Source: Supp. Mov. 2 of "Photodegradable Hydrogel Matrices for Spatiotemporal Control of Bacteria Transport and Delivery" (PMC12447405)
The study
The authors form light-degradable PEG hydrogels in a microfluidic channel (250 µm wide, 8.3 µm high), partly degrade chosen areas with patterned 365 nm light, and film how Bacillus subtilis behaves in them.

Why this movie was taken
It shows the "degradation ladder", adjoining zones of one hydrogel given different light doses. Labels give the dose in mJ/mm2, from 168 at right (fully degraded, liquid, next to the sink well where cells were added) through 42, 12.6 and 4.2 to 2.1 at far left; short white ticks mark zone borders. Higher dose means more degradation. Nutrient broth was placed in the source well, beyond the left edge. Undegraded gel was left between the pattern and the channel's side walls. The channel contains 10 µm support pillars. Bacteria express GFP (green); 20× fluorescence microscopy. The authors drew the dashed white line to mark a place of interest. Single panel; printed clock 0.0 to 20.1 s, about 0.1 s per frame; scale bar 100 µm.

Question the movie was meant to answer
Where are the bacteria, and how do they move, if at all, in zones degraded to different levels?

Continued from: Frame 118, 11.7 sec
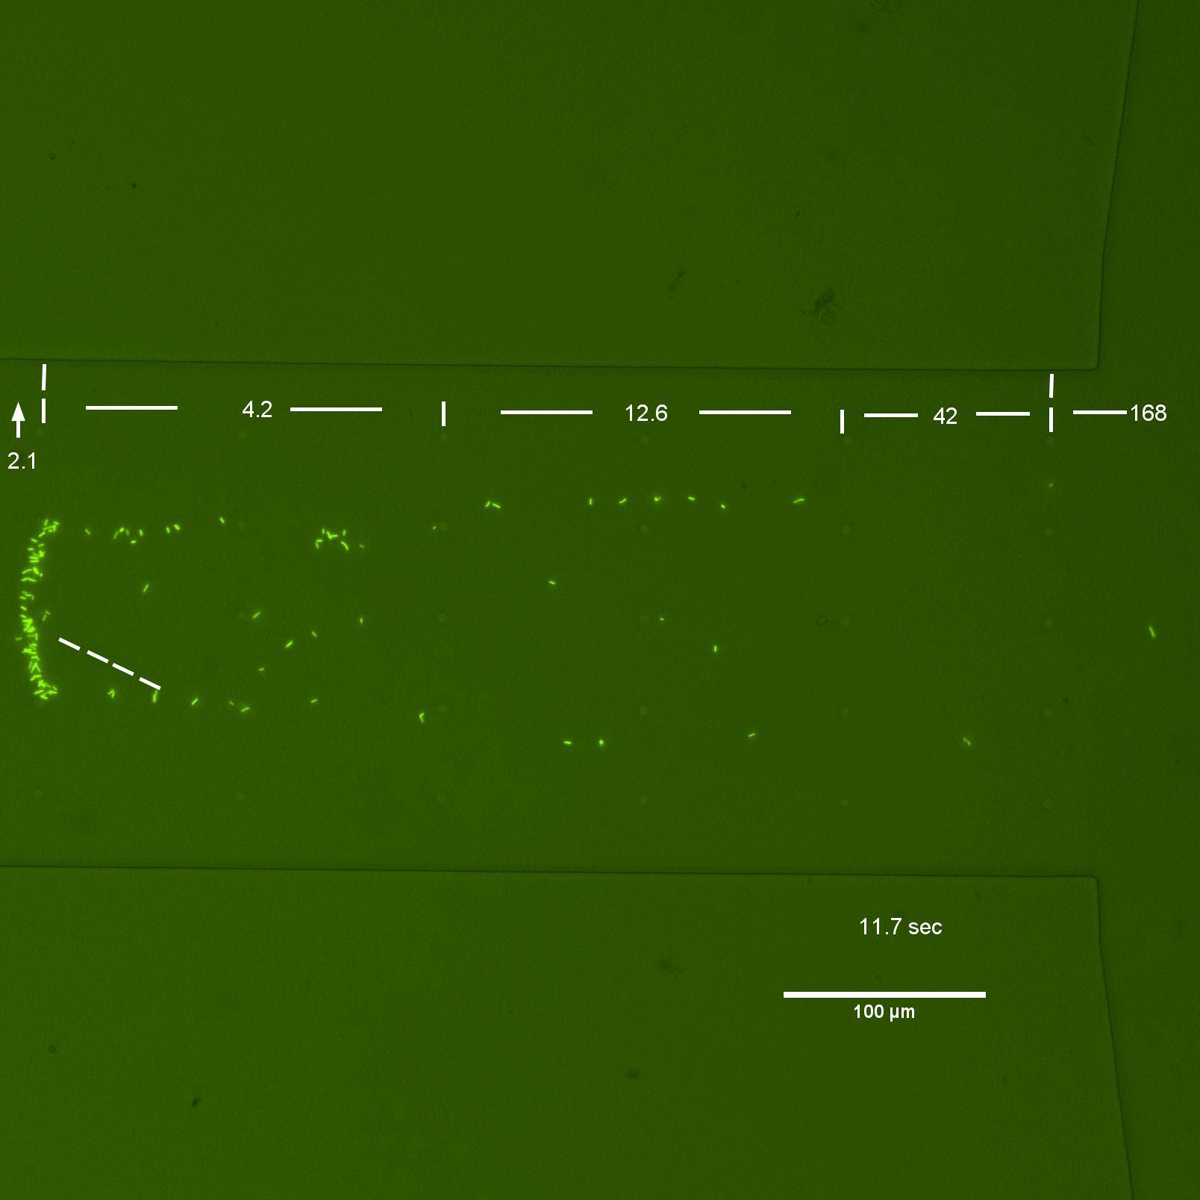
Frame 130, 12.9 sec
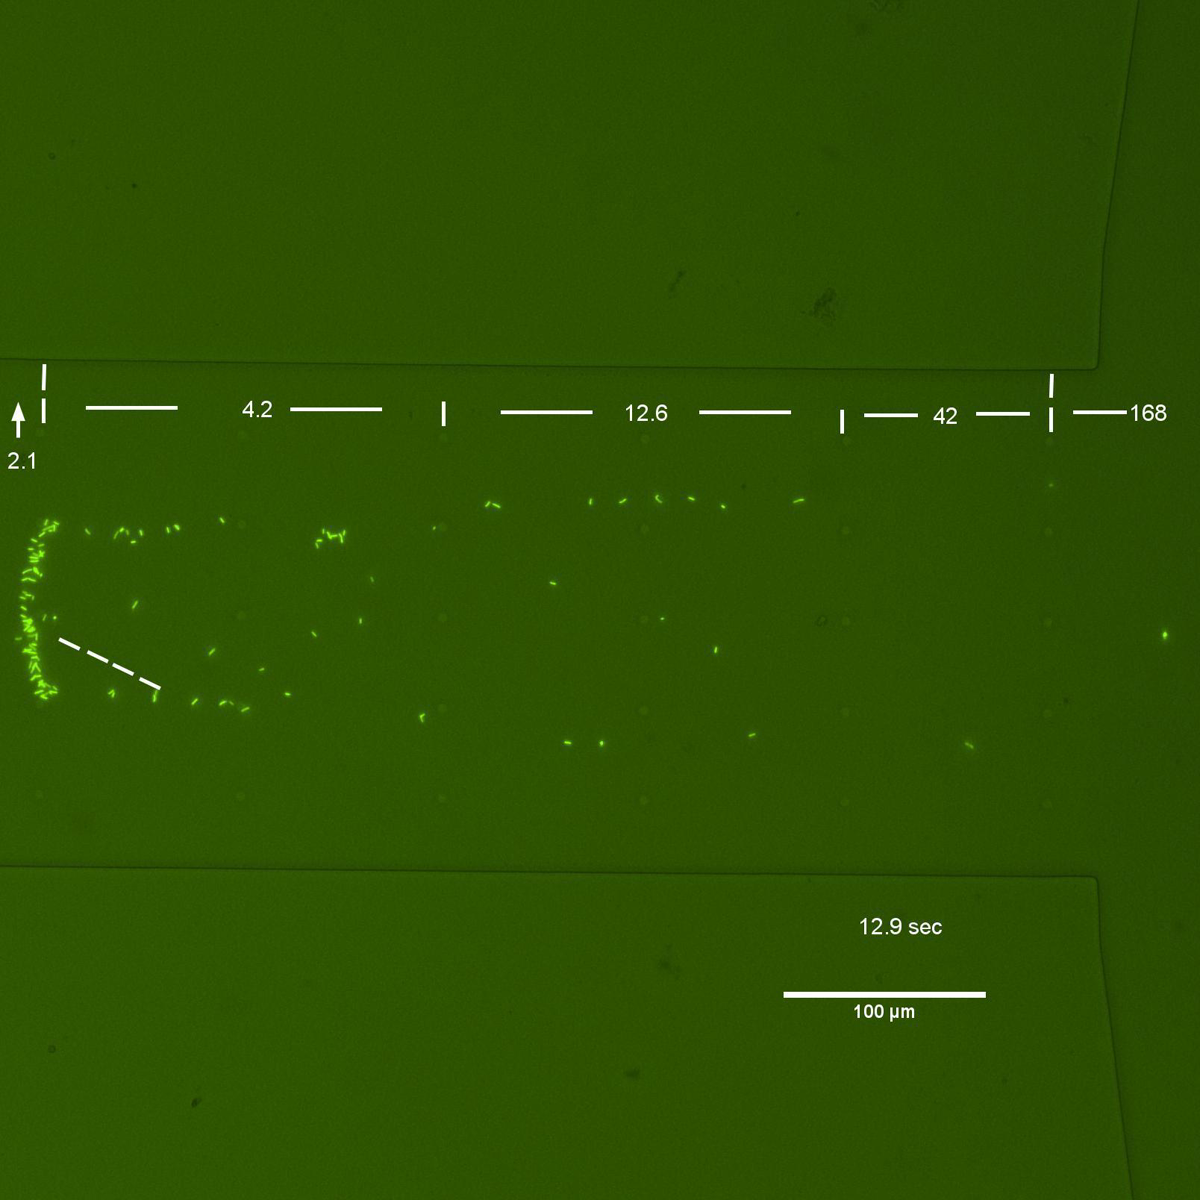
Stopping at the firmer margin of 4.2 again proves reversible. The cell that stopped there at about 11.2 s stays until roughly 11.9 s, then sets off toward the source along the side at 13 µm/s. The wobbling runner wedges into the side cluster and doesn't leave, so it is at least paused, while the sinkward cell leaves the cluster's edge and heads about 17 µm into the lane at 14 µm/s.

Of the two fast cells that left the opposite side, the former resident covers about 44 µm at roughly 35 µm/s, reaching this side among stationary cells by 12.7-12.9 s. On the way it overlaps a still mid-lane cell at 12.1-12.3 s without stopping or displacing it. The channel is deep enough for the swimmer to have passed above or below, so the overlap says little about the gel around the still cell. The other, the margin runner, slows from about 30 to 17 µm/s, perhaps a reorientation or local resistance.

A creeper keeps 8 µm/s. In 12.6 no cell runs, and the 2.1 band does not advance.

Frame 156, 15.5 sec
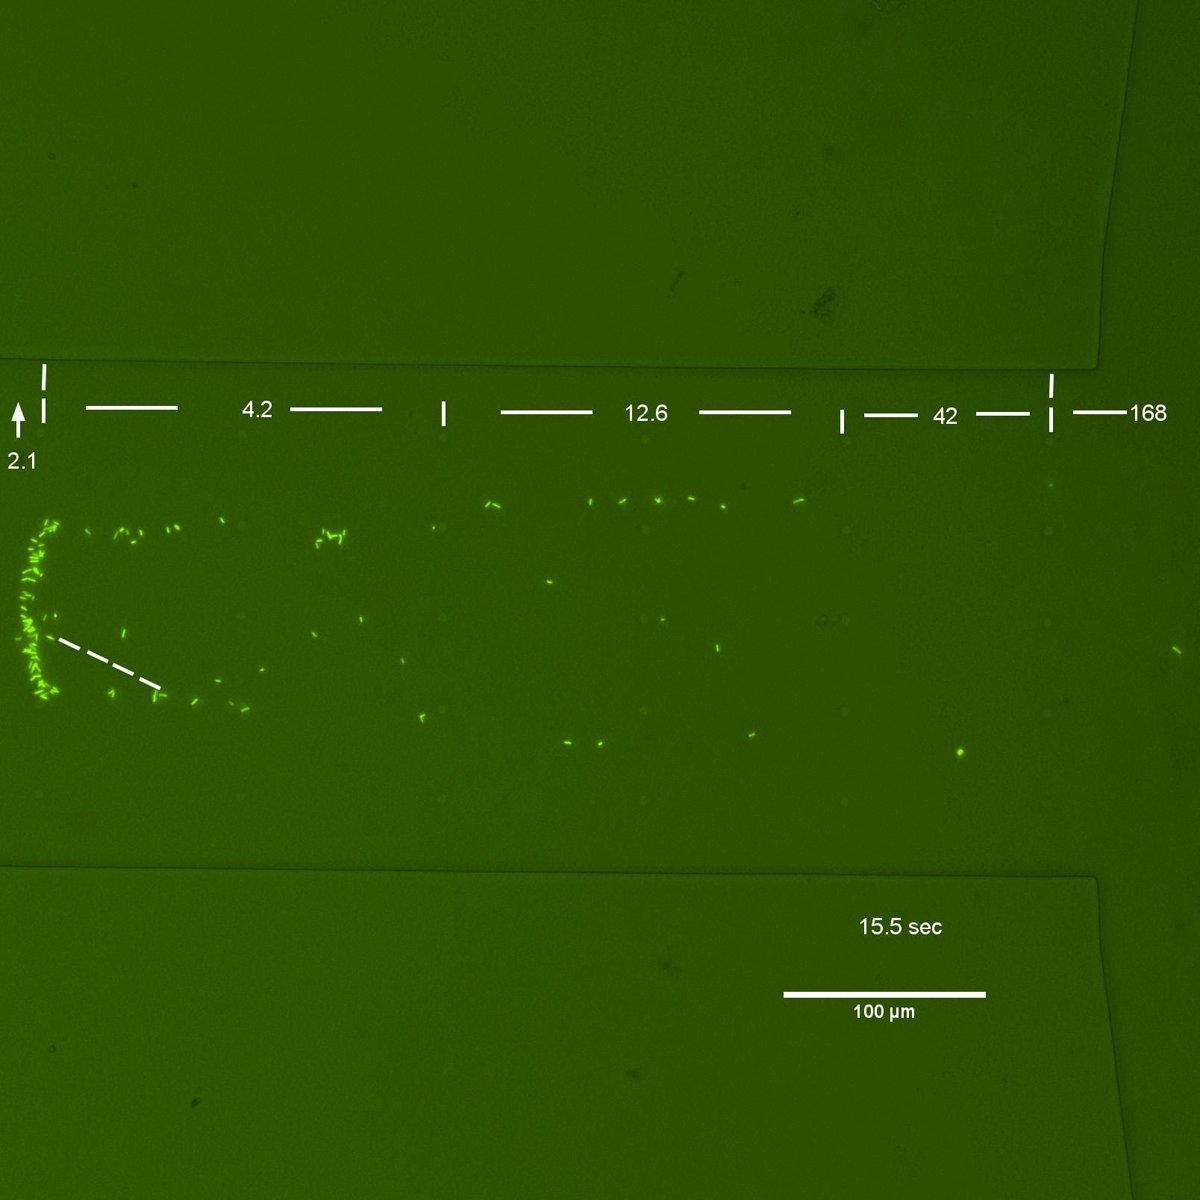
The last stretch of 4.2 gel carries the fastest sustained run yet. The former resident that crossed the lane does not lodge at the side: it slides along it at roughly 20-35 µm/s, past a still cell that never leaves its place, while the slowed margin runner recovers to about 30 µm/s and converges on the same spot. They touch at about 13.8 s. The former resident keeps going and by 14.0 s heads back into the lane along the path the authors marked, covering about 60 µm at roughly 40 µm/s and reaching the band's edge by 15.5 s. The margin runner instead drops to 4-9 µm/s and creeps about 7 µm along the margin. So the margin redirects one swimmer toward the barrier and slows another, and the 4.2 network adds little drag on the marked path.

Other cells hold steady paces: the creeper about 6 µm/s, the side-following cell 13 µm/s, and the sinkward cell, crossing the lane, about 17 µm/s. Those favour lasting differences in motor output, but the margin runner's fall from 30 to below 10 µm/s shows that place, or flagellar state, also matters.

No cell runs in 12.6, and none passes the 2.1 border.

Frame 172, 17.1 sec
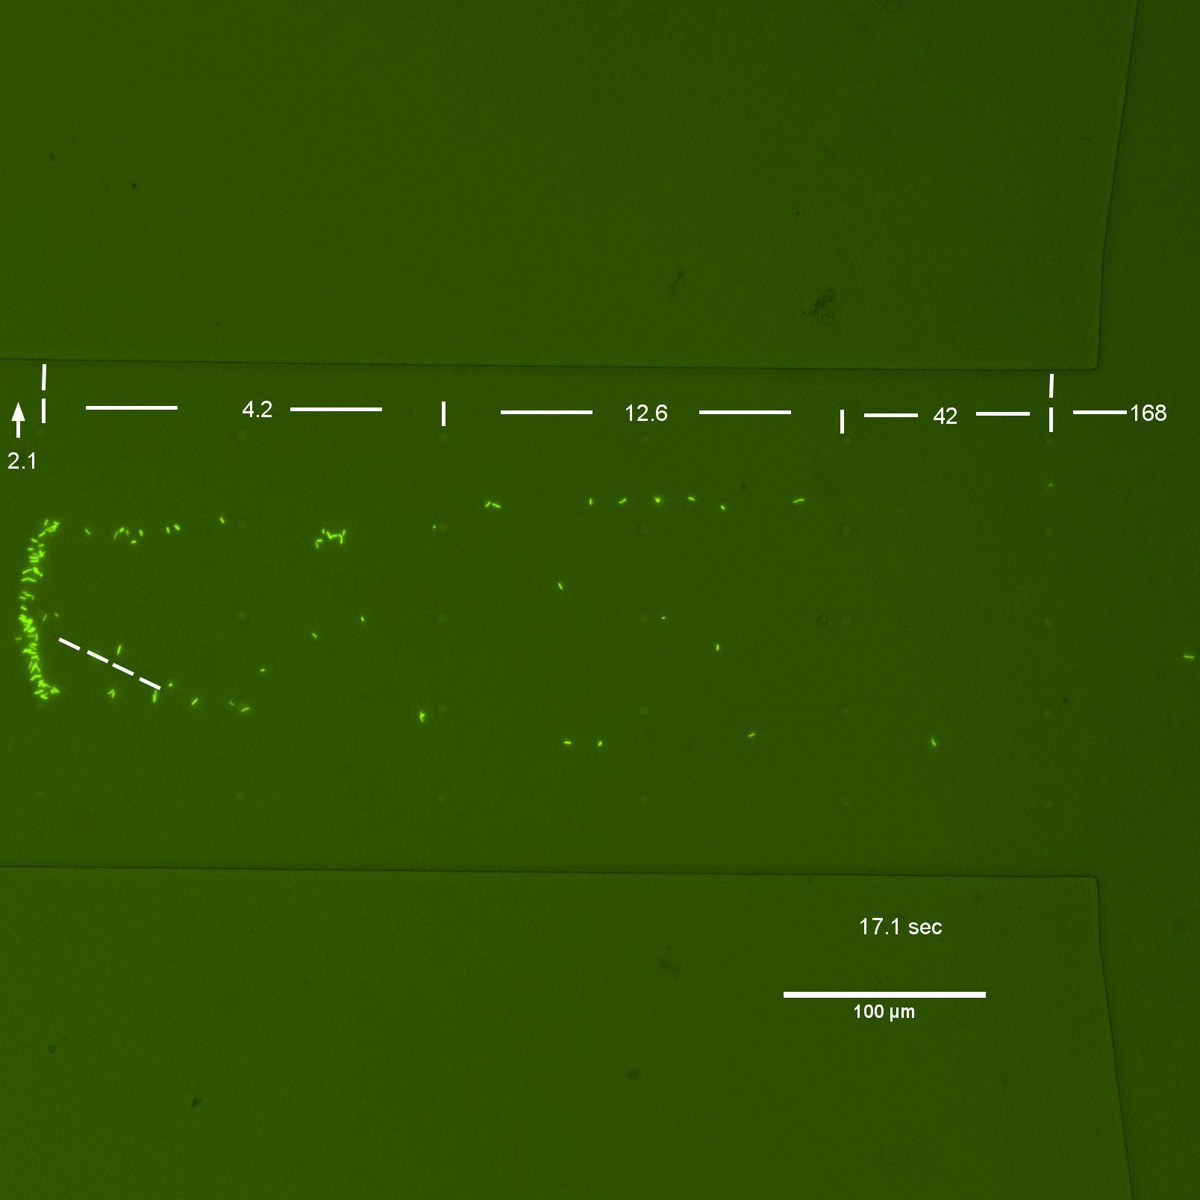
A second cell takes the marked path. The first runner merges with the packed band by about 15.8 s, and no cell appears beyond it. By then the margin runner has crept onto a still cell at the foot of the path; at 15.9-16.0 s one cell emerges on the far side, with the still cell unmoved, so it is probably the same runner. It heads along the marked line at about 26 µm/s, some 28 µm by 17.1 s, within about 5 µm of the first runner's track. It had been making only 4-9 µm/s against the margin. Two cells on nearly one route, about two seconds apart, fit an easier channel through uneven gel, although a shared starting point and attraction to broth could give the same course.

A creeper makes 5-6 µm/s, and the side-following cell about 15 µm/s, nearing the foot of the path. The sinkward cell reaches the opposite side at about 18 µm/s and merges with a resident there.

The cell in 42 makes its largest net move so far, about 14 µm sourceward, on a scalloped track as its axis swings. The 168 cell drifts 7 µm sinkward, still rotating. Opposite directions argue against a shared flow, so both are probably motile. More degraded gel does not by itself produce straight runs.

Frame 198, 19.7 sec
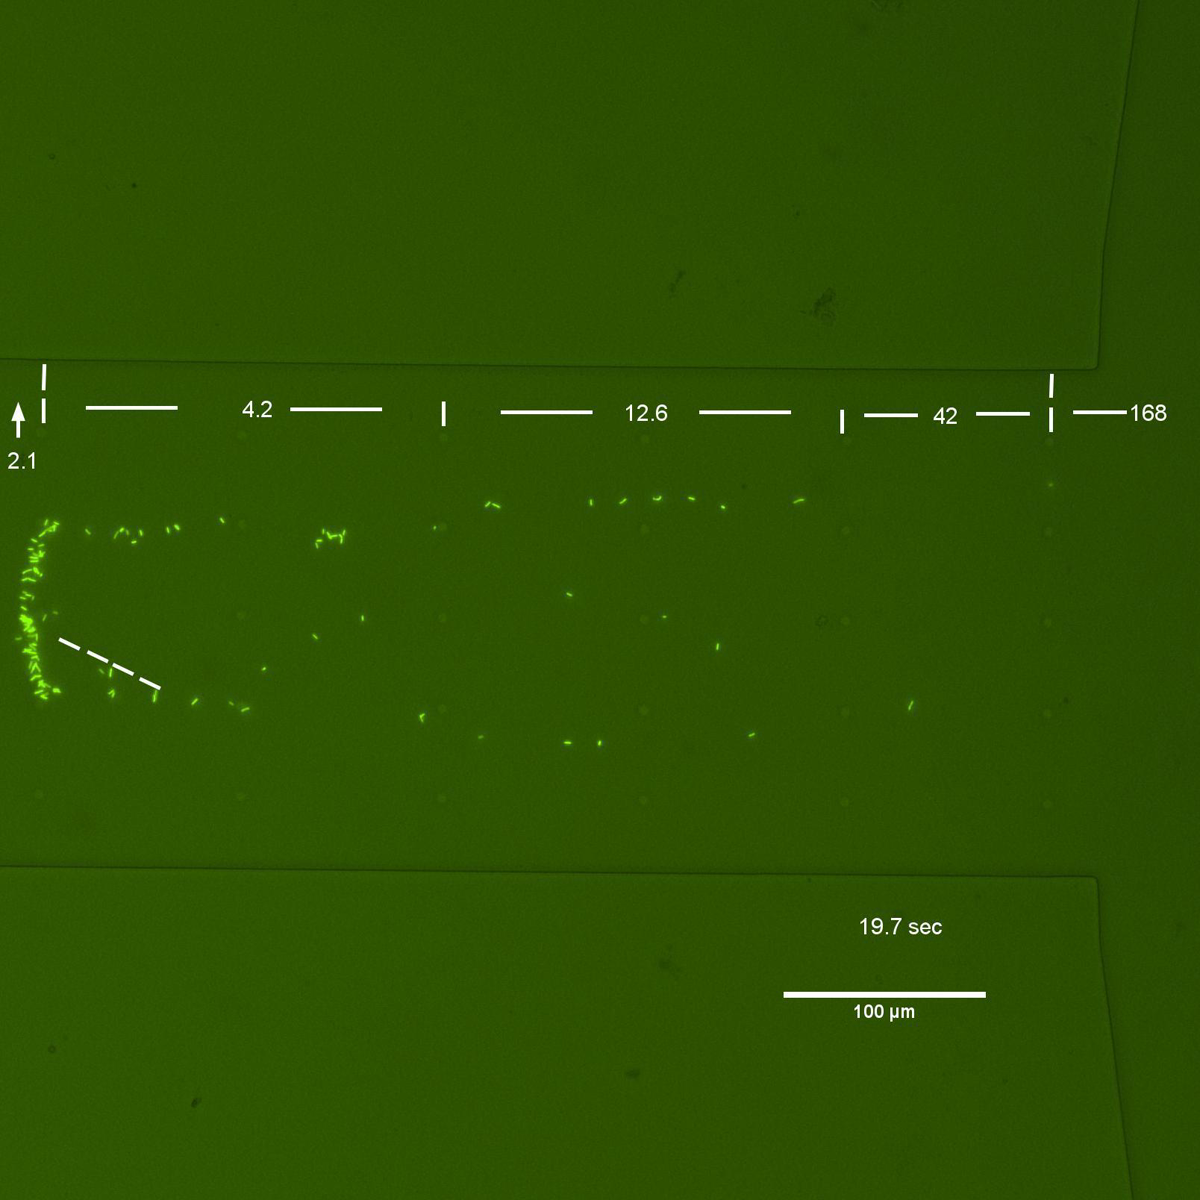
The marked path delivers a second cell to the barrier. The runner keeps about 24 µm/s and merges with the packed band by roughly 18.4 s, within a few micrometres of where the first one did, and none appears beyond. A third cell then starts the same way: the side-follower passes the still cell at the foot of the path at 17.8-18.1 s, and from 18.7 s runs toward the band at about 20 µm/s, up from roughly 10, on a line 5-7 µm to one side, overlapping the creeper on the way. Repeated use strengthens the case for an easier route, though all three start from nearly the same place.

The sinkward cell travels back down the ladder. One cell leaves the resident at the side of 4.2 by about 17.7 s and follows the widening margin into 12.6 at 14-18 µm/s, then falls to about 6 µm/s some 18 µm inside. If it is the crosser, a threefold higher dose gave it no extra speed, though the margin may be firmer than mid-lane.

The cell in 42 moves about 21 µm toward the source and mid-lane while its axis swings roughly every 1.2 s, so it is swimming with a wobble. Simulations attribute such wobble to a bundle inclined to the body (PMC7940165). In 12.6, a mid-lane cell creeps 6 µm. The 168 cell leaves view sinkward, and the band does not advance.

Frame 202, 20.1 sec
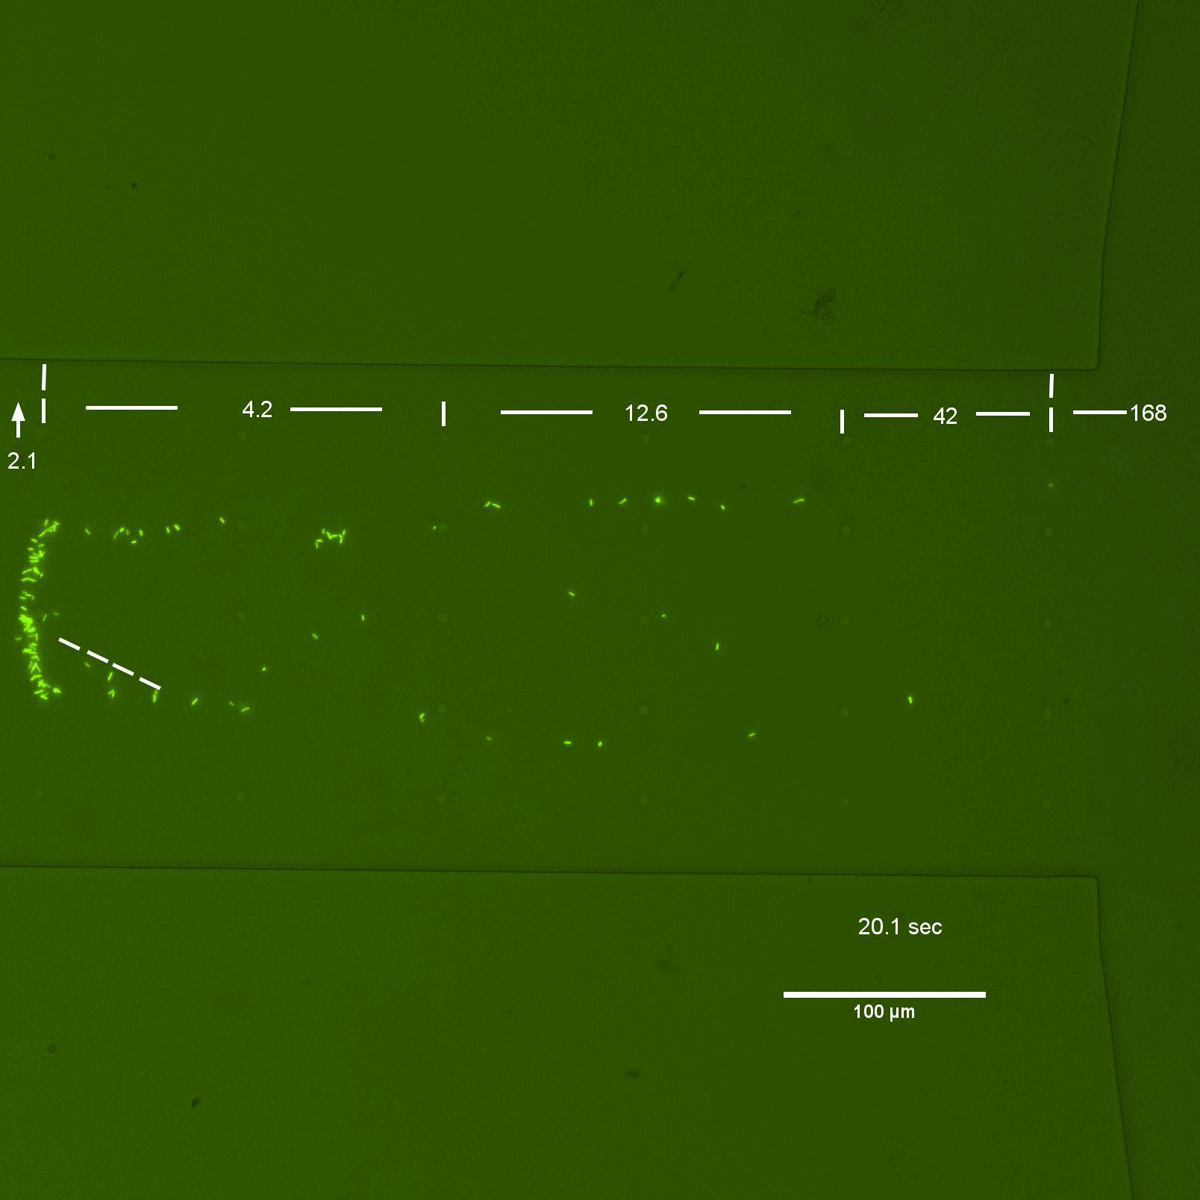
The third cell on the marked route clears the creeper it had overlapped: it gains about 8 µm toward the band at roughly 19 µm/s, parallel to the marked line and 5-7 µm to one side, while the creeper barely moves. Two cells at the same place thus still differ about fourfold, so an easier route cannot be the whole explanation for pace. The cell that crossed back into 12.6 continues sinkward along the margin, 4-5 µm at about 11 µm/s, so the softer gel still gives it no boost. The pivoting cell at the side of 12.6 turns end-on once more, and the 42 cell moves 3 µm as its axis swings.

The 2.1 band does not advance. Over these 20 seconds, the cells place the stopping point between 4.2 and 2.1 mJ/mm2: above it fast swimming is possible, although many cells stay still, and below it I saw none pass. Sinkward travel shows that any attraction to broth only biases movement, and without a nutrient-free comparison chemotaxis remains an inference.

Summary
*Bacillus subtilis* swims by rotating flagellar bundles, and light decides where the PEG network lets it through by cutting crosslinks. Before filming, cells had already packed against the 4.2/2.1 border and lined the sides of a lane that narrows toward the source (0.0 s). Over 20 s the band never advanced, while individual cells kept moving behind it. Runners in 12.6 made about 20-30 µm/s and entered 4.2 without slowing (0.5-1.1 and 2.3-2.4 s). At least four cells joined the band: a creeper from about 6.3 s, a fast runner that had crossed all of 4.2 by 10.8 s, and two cells that followed the marked path one after the other, at about 40 µm/s (14.0-15.8 s) and 25 µm/s (16.0-18.4 s). A third had started the same way by 20.1 s. Other cells in 4.2 crept at 5-8 µm/s, swam at 12-18 µm/s or stayed still. The sides held, released and steered cells; one probable single cell travelled from deep 4.2 back into 12.6.

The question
The movie answers this partly. Most cells are in 4.2, above all at its border with 2.1, where they stay packed (0.0 and 20.1 s). None visibly crosses, though only a sliver of 2.1 is in view. In 4.2 and 12.6, fast swimmers share the lane with slow and still cells (3.3, 7.7, 11.7 s), so both gels permit swimming without guaranteeing it. In 42 and 168, essentially one cell each moves slowly with a swinging axis, too few to describe those zones. The threshold between 4.2 and 2.1 is clear; how speed depends on dose is not. Without a nutrient-free control, attraction to broth is inferred here.

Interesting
Two cells ran the marked path within about 5 µm of each other, two seconds apart, and a third ran parallel beside it. The second had been creeping at 4-9 µm/s against the margin before making 26 µm/s there. This suggests an easier route through uneven gel (moderate confidence); in packed hydrogel, *E. coli* likewise alternates trapping with hops along directed paths (PMC6502825). A common starting point and attraction to broth could also align them. Comparing many tracks with chance, and mapping the gel with beads, would test this.

Both cell and place seem to set pace. A creeper stayed at 5-9 µm/s and the sinkward cell mostly at 11-18 µm/s throughout, and in the paper's liquid-well movie speeds also spread from a few to about 35 µm/s, which points to motor differences. Yet one runner went from 20 to 4, 35, below 10 and 26 µm/s, and another rested over seven seconds at the side before swimming off at its old speed. The lane's sides are therefore reversible traps and guides (fairly sure of the behaviour, less of its cause); stray light at the pattern's edge may leave firmer gel there. Measuring the light profile and sharpening it would test this.

The cell in 42 swings its axis regularly, about every 0.7 s early and 1.2 s late, on a scalloped track. That is a wobbling swimmer rather than one that tumbles often (moderate confidence), perhaps with a poorly aligned bundle. Labelled flagella, and many tracks per zone with a non-motile control, would tell.

